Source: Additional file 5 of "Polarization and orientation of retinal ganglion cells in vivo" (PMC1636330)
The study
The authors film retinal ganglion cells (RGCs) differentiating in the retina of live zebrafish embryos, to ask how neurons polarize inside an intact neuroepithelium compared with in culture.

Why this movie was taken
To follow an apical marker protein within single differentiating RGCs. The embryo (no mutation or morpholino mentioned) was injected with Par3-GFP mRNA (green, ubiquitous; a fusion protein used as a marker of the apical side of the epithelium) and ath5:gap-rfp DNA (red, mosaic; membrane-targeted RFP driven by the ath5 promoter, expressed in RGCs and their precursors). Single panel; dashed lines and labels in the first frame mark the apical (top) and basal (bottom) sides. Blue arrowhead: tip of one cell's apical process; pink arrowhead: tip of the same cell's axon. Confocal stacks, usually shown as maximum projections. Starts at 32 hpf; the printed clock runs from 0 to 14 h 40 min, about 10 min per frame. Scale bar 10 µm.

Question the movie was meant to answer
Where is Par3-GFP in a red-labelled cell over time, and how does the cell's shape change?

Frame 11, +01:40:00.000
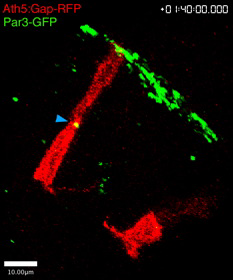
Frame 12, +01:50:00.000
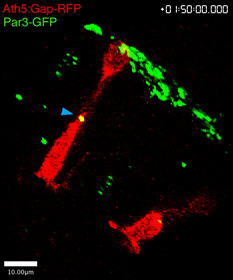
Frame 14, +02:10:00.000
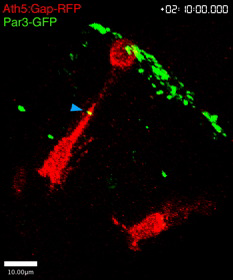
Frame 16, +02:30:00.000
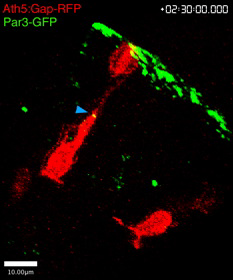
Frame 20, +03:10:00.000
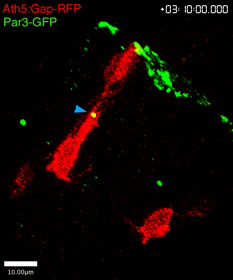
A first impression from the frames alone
A Par3-GFP spot in an unlabelled cell appears to repeat the tracked RGC's kinetics: a fast inward run, then a long stop. Seen: a compact bright Par3-GFP spot, not in the notes, lies inward of the apical band at 01:40. It moves away from the band frame by frame through 01:50, 02:00, 02:10 and 02:30. Measured from the labelled apical contact to remove drift, I estimate roughly 4-5 µm per 10 min at first, slowing after 02:10, about 18 µm in all. A similar spot then stays within a few micrometres from 02:30 to about 05:20. The tracked RGC's tip also ran at about 5 µm per 10 min and then paused for hours. Inference: Par3-GFP is ubiquitous, so this may be the withdrawing tip of an unlabelled RGC. If so, fast release followed by a long pause would be a general programme, measurable in many cells without a membrane label. Positions were read from contact sheets, and linking the spot across hours assumes one particle.

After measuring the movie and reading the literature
Polarity-protein spot runs inward, then stops
In a fish embryo's retina, one bright dot of an apical-end protein in unlabelled tissue moved inward for about 50 minutes and then stayed put for about three hours, much as a nearby labelled nerve cell's shrinking process did, but the original paper already plots such dots doing this.

The tests that would settle this, 3D tracking and a membrane label at the spot, cannot be done on this movie. What follows is what projections can show.

When a retinal ganglion cell (RGC) matures it lets go of the apical surface and pulls its apical process inward. Here only a few cells carry the red membrane label, while Par3-GFP is made everywhere. The first reader noticed a green spot, away from any red cell, that seemed to behave like the labelled cell's retracting tip.

The spot is real. From frame 11 to 16 it moves smoothly inward. Against the labelled apical contact it covers about 18 um, with steps falling from about 5 to 2 um per 10 min and then near zero. The second red cell body, an independent reference, gives the same answer. It then holds within about 4 um until frame 34, with a few missing frames. No rival spot of that brightness lies near the path during the run. The labelled tip, measured the same way, goes from 12 to 26 um in 50 min, then hovers at 22-26 um.

Some results count against the wider reading. The spot is never seen leaving the apical band. Isolated detections after frame 34 lie up to 7 um farther on. Of 6 unlabelled granules that could be followed for at least 6 detections, only this one ran fast and then paused; one more moved slowly and then nearly stopped, and 4 showed no run.

In the Par3-GFP-only movie one granule, measured with its printed arrowhead masked, moved about 10 um in 50 min and then 5-6 um in the next three hours.

The best reading is the tip of a withdrawing process in a neuron without RFP. That is inferred; another neuron type or an internal granule is not excluded.

The finding is not new. The paper states that Par3-GFP granules move inward as RGCs begin to differentiate and mark retracting RGC tips. Figure 6a plots such granules in tissue without a membrane label and calls them process tips; its blue trace drops about 27 um in roughly 75 min and then stays level for over two hours. Calling this a general programme goes too far: the yellow granule in that panel pauses and descends again, and the 25 curves of Figure 3 vary widely. What remains is one further, unmarked example of a published behaviour.

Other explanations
1. Drift or eye rotation: rejected for the run, since two reference points give the same 18 um; <3%. It explains the rightward motion during the pause.
2. Different granules linked by chance: unlikely in frames 11-17; about 10-15% for the late part, given the gaps at frames 25-26, 30 and 35.
3. Tip of another early neuron (for example an amacrine precursor): cannot be separated without a label; about 15%.
4. Internal Par3-GFP vesicle or overexpression aggregate in a progenitor, or debris or an immune cell: about 10%. The 4 long tracks without a run show that not every granule in this movie behaves like a retracting tip. The radial path and long stop argue against a wandering immune cell.
5. Part of the second red cell: unlikely; the spot stays about 11-15 um from that soma's centroid during the pause, with no visible red beneath it.

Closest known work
PMC1636330 (source, opened): same marker, stage, inference and run-then-pause motion in Additional file 4 and Fig 6a. All that is left as new is that one more such granule is visible, unmarked, in Additional file 5.
PMC4823885 (opened in passages): primary cilium at the tip of retracting RGC apical processes; different marker, labelled cells.
PMC5767219 (review, opened in passages): fast then slow phases of RGC soma translocation; concerns the soma, not a Par3 granule.
PMC7252506 (abstract opening only): chick neurons retain an Arl13b particle that moves to the cell body after apical abscission; different marker and tissue.

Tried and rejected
Distance to a fitted apical band was unstable on the spot's side (12-28 um during the pause), so point references were used. The first S4 script failed on image format; the second followed the printed arrowhead; masking the arrowhead gave a usable track. The frame-difference check found no repeated frames in 9-35. S6 was viewed, not quantified. Searches for the light-sheet study of RGC translocation returned only the review.
Tests that could not be run: 3D tracking, and a dense membrane label at the spot.

